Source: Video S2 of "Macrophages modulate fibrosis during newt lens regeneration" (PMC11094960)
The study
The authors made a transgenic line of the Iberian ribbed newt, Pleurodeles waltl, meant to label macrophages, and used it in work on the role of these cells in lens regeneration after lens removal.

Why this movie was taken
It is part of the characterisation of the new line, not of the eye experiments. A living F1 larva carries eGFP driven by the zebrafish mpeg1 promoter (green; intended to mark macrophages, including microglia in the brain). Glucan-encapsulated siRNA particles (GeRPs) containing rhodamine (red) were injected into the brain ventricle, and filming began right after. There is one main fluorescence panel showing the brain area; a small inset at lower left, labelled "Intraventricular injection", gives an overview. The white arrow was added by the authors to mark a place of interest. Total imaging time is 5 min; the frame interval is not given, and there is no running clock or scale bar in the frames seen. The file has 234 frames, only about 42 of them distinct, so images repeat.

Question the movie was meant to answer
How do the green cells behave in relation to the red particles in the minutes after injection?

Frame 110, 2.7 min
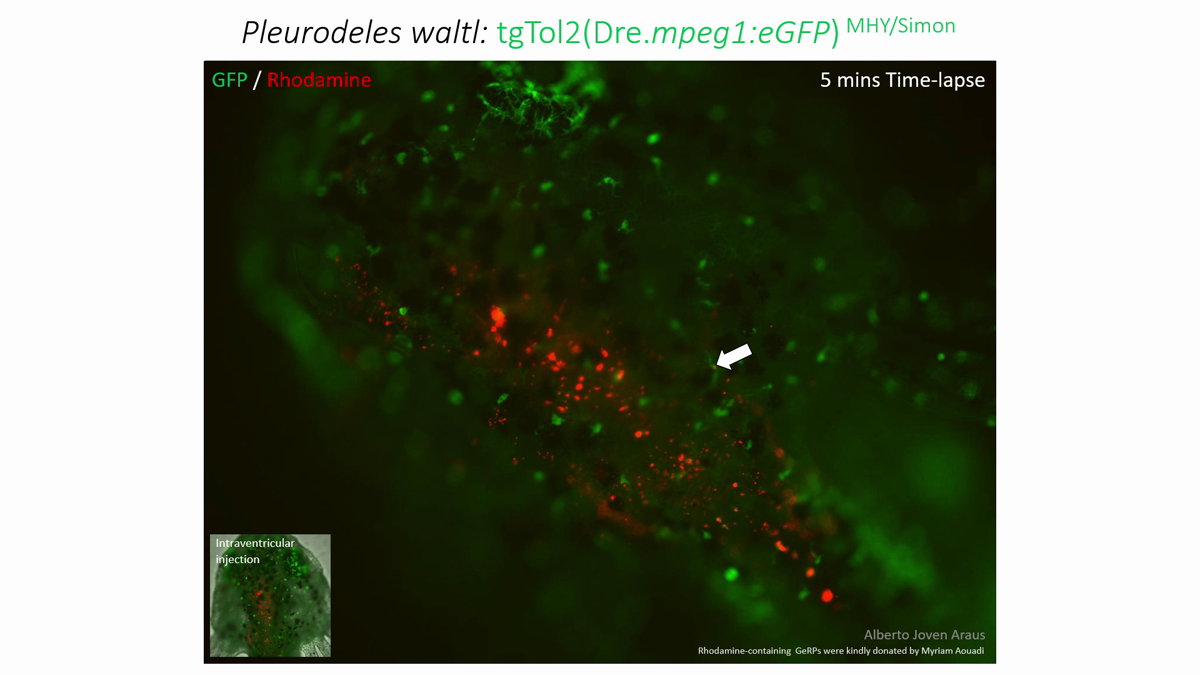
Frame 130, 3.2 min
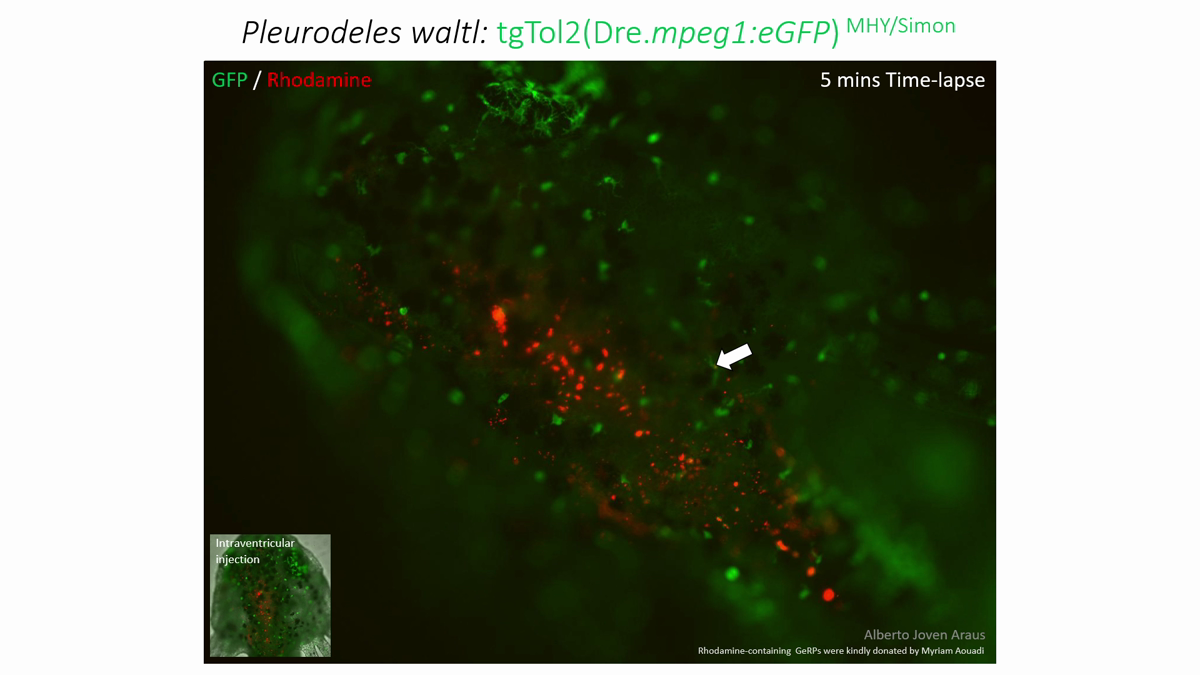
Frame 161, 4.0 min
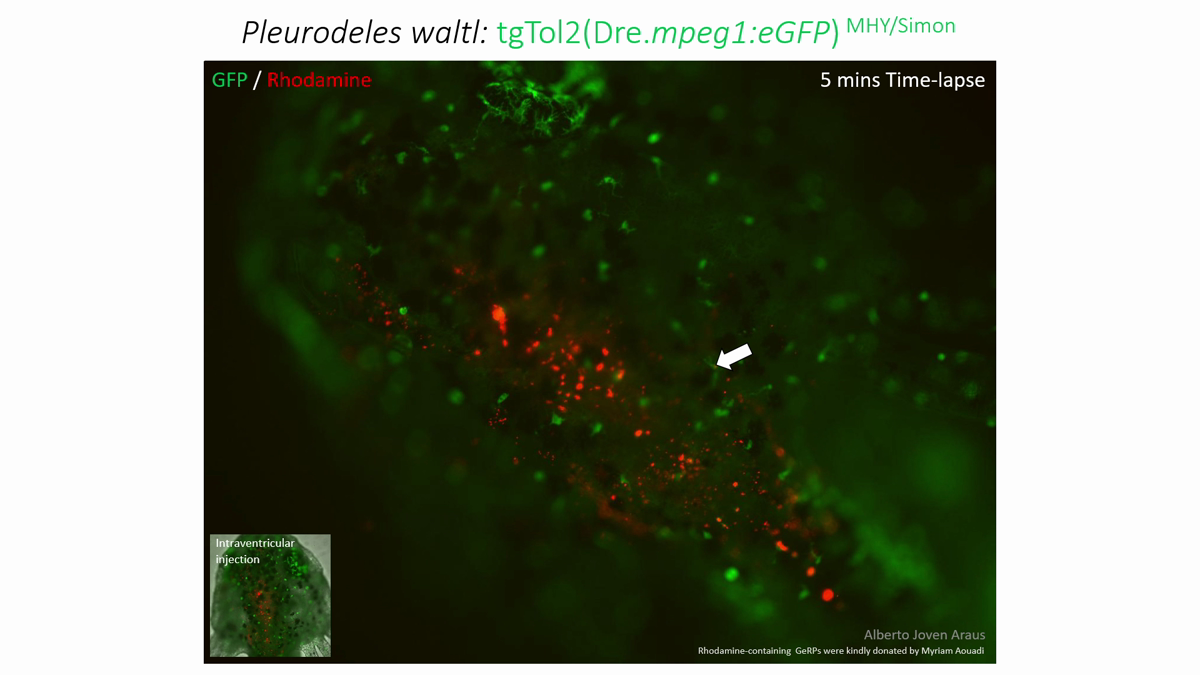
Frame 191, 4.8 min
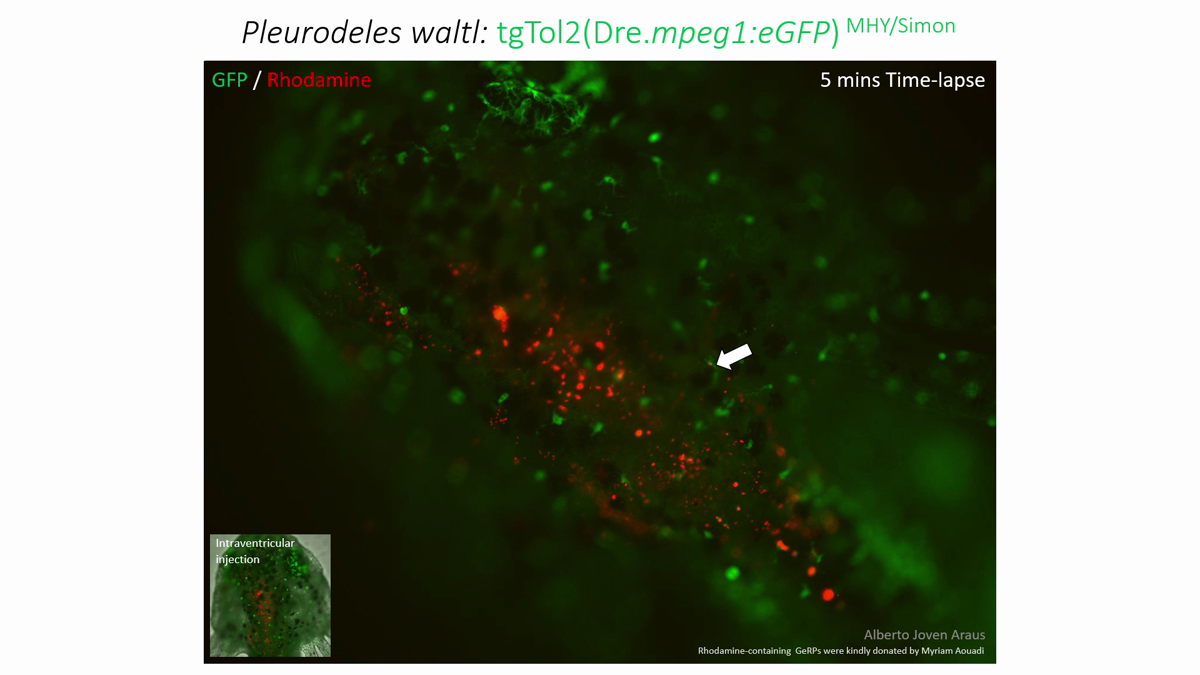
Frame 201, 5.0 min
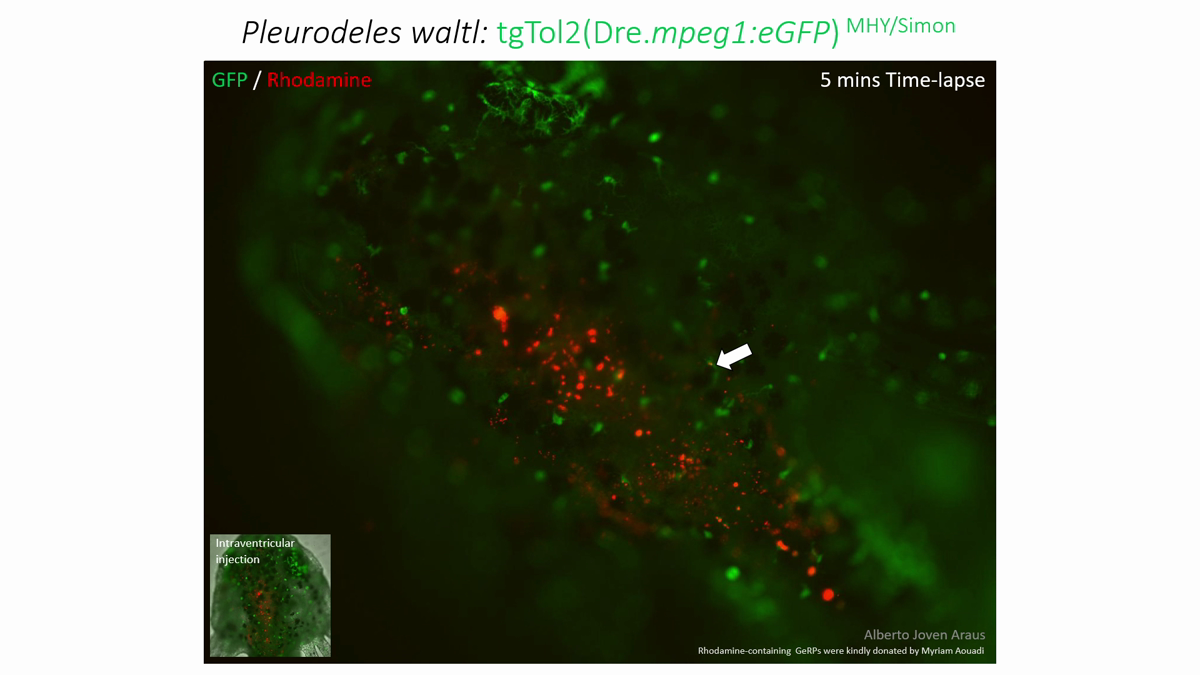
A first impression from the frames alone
A mixed GFP and rhodamine spot shifts along a process after the branch ahead of it has shortened. Seen, as recorded in the notes: the spot keeps to the bend until about 4.0 min while the fine branch beyond it shortens. It then brightens, shifts about two punctum widths into the short branch between about 4.2 and 4.5 min, and stays there with the brightest GFP, while neighbouring puncta are fixed. Inference: the cell may first hold a particle, shorten the process, then shift the cargo in one step. The order is unusual for simple inward retraction, because the spot moves away from the thicker segment. It could instead be a process tip folding onto the particle or a whole small cell moving.

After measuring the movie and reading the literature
Captured particle shifts along a newt macrophage arm
In a living newt brain, one red particle on the arm of a macrophage-like cell stays put for about four minutes while the thin branch beyond it shortens, then moves roughly 10 micrometres into what is left of that branch.

Brain macrophages and microglia catch debris with long arms and usually carry it to the cell body. At the authors' arrow a red particle sits on a bent GFP+ process. The first reader saw it wait, then move the 'wrong' way after the branch ahead had shortened. First, what this file cannot test: depth, the position of the cell body, internalization, and whether retraction causes the shift.

The sequence is real, in 1 event. The file holds about 20 true exposures, roughly 15 s apart if they span 5 min. Corrected with two neighbouring puncta, the spot stays within 1.1 px of its start through frame 166, then moves 5-6 px over two to three exposures and stops. The 95th percentile for 149 other puncta is 1.5 px. At about 1.7 um/px, estimated from Fig. 1D, the move is near 10 um. Beforehand the far green edge retracts 12-13 px and settles two to three exposures before the spot moves. GFP at the spot exceeds bleed-through. A simulation shows the painted arrow shifts the measured position by no more than 0.4 px and does not explain the brightness dip; focus may.

Several results limit the reading. Of 5 mixed red-green puncta only this one moved, and the arrowed particle in Video S3 stayed still. Total red varies by about 30%, so a single moving object is favoured rather than proved. The distal green starts as two pieces, so it may not be one branch.

How did the particle move? If all the distal green had moved with it, the green centroid would sit at x=704.6; it is at 708.8, having started at 709.3. If only the small green blob at the bend had moved, it would be at 707.3. Movement of a whole cell is therefore unlikely, but a cup or fold that drags some green remains possible, and the local green peak did move with the red. I give 55% to cargo transport and 28% to such reshaping. The claim of an unusual direction is not supported, since no cell body is identified and the particle was already at the bend in frame 1.

The paper marks this site as a first internalization event and shows particles in GFP+ cells at 20 h, but the passages read do not describe the sequence. The nearest work, in zebrafish microglia, already shows branch-tip phagosomes being carried along branches. What is left is one newt example with a clear order of events. Fast confocal imaging with the soma in view would decide its direction.

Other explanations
1. A phagocytic cup, or the process tip folding or contracting, drags the particle with local green: about 28%. For: local green peak moves with red and green gathers at the new site. Against: distal edge static, centroid moves less than predicted.

2. A small cell or fragment carrying the particle moves: about 6%. For: compact green-red body at the end. Against: whole-green translation prediction fails (704.6 vs 708.8).

3. The particle is outside the cell or at another depth and slides or is pushed by fluid: about 8%. For: loose aggregates move in this movie and there is no z. Against: long hold, path along the branch, stop inside it.

4. Drift, repeated frames, arrow overlay or a second particle appearing as the first fades: about 3%. Local controls, the 149-punctum null, intermediate positions and the overlay simulation speak against it; the varying red total leaves the second-particle version open.

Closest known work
Nearest, opened: PMC9674339. Zebrafish microglia form phagosomes at tips of ~20 um branches, then carry them to the cell body; branches retract at 3.6 and filopodia at 8.1 um/min. Same: branch-borne cargo, similar retraction speed (~6-7 um/min here, inferred). Different: apoptotic neurons, known cell bodies, inward direction established. Left as new: only one newt, glucan-particle example in which the spot shifts after the branch beyond it has shortened; direction relative to the soma unknown.

PMC5719076 (opened): cultured macrophage phagosomes pause and run both ways depending on size (1, 2, 3 um), at ~30 nm/s, slower than the best step here.

PMC5938291 (opened): islet macrophage filopodia capture injected microparticles; no hold-then-shift.

PMC4553390 (opened): zebrafish spinal microglia extend and retract processes and engulf debris.

PMC9512794 (opened): phagosomes show active centripetal runs.

PMC11130734 (search abstract only): isolated phagosomes move both ways on microtubules.

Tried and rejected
Stage drift (local puncta, 149-punctum null). Repeated frames. Bleed-through. Whole-green translation. My own earlier claim that the arrow explains the dimming and brightening: the overlay simulation did not support it. My own earlier claim that red is conserved: narrowed, totals vary by about 30%. Repeat in other mixed spots (0 of 4) and in Video S3 (0 of 1): not found. One search for a filopodial stepwise-pulling paper failed, so it is not used.

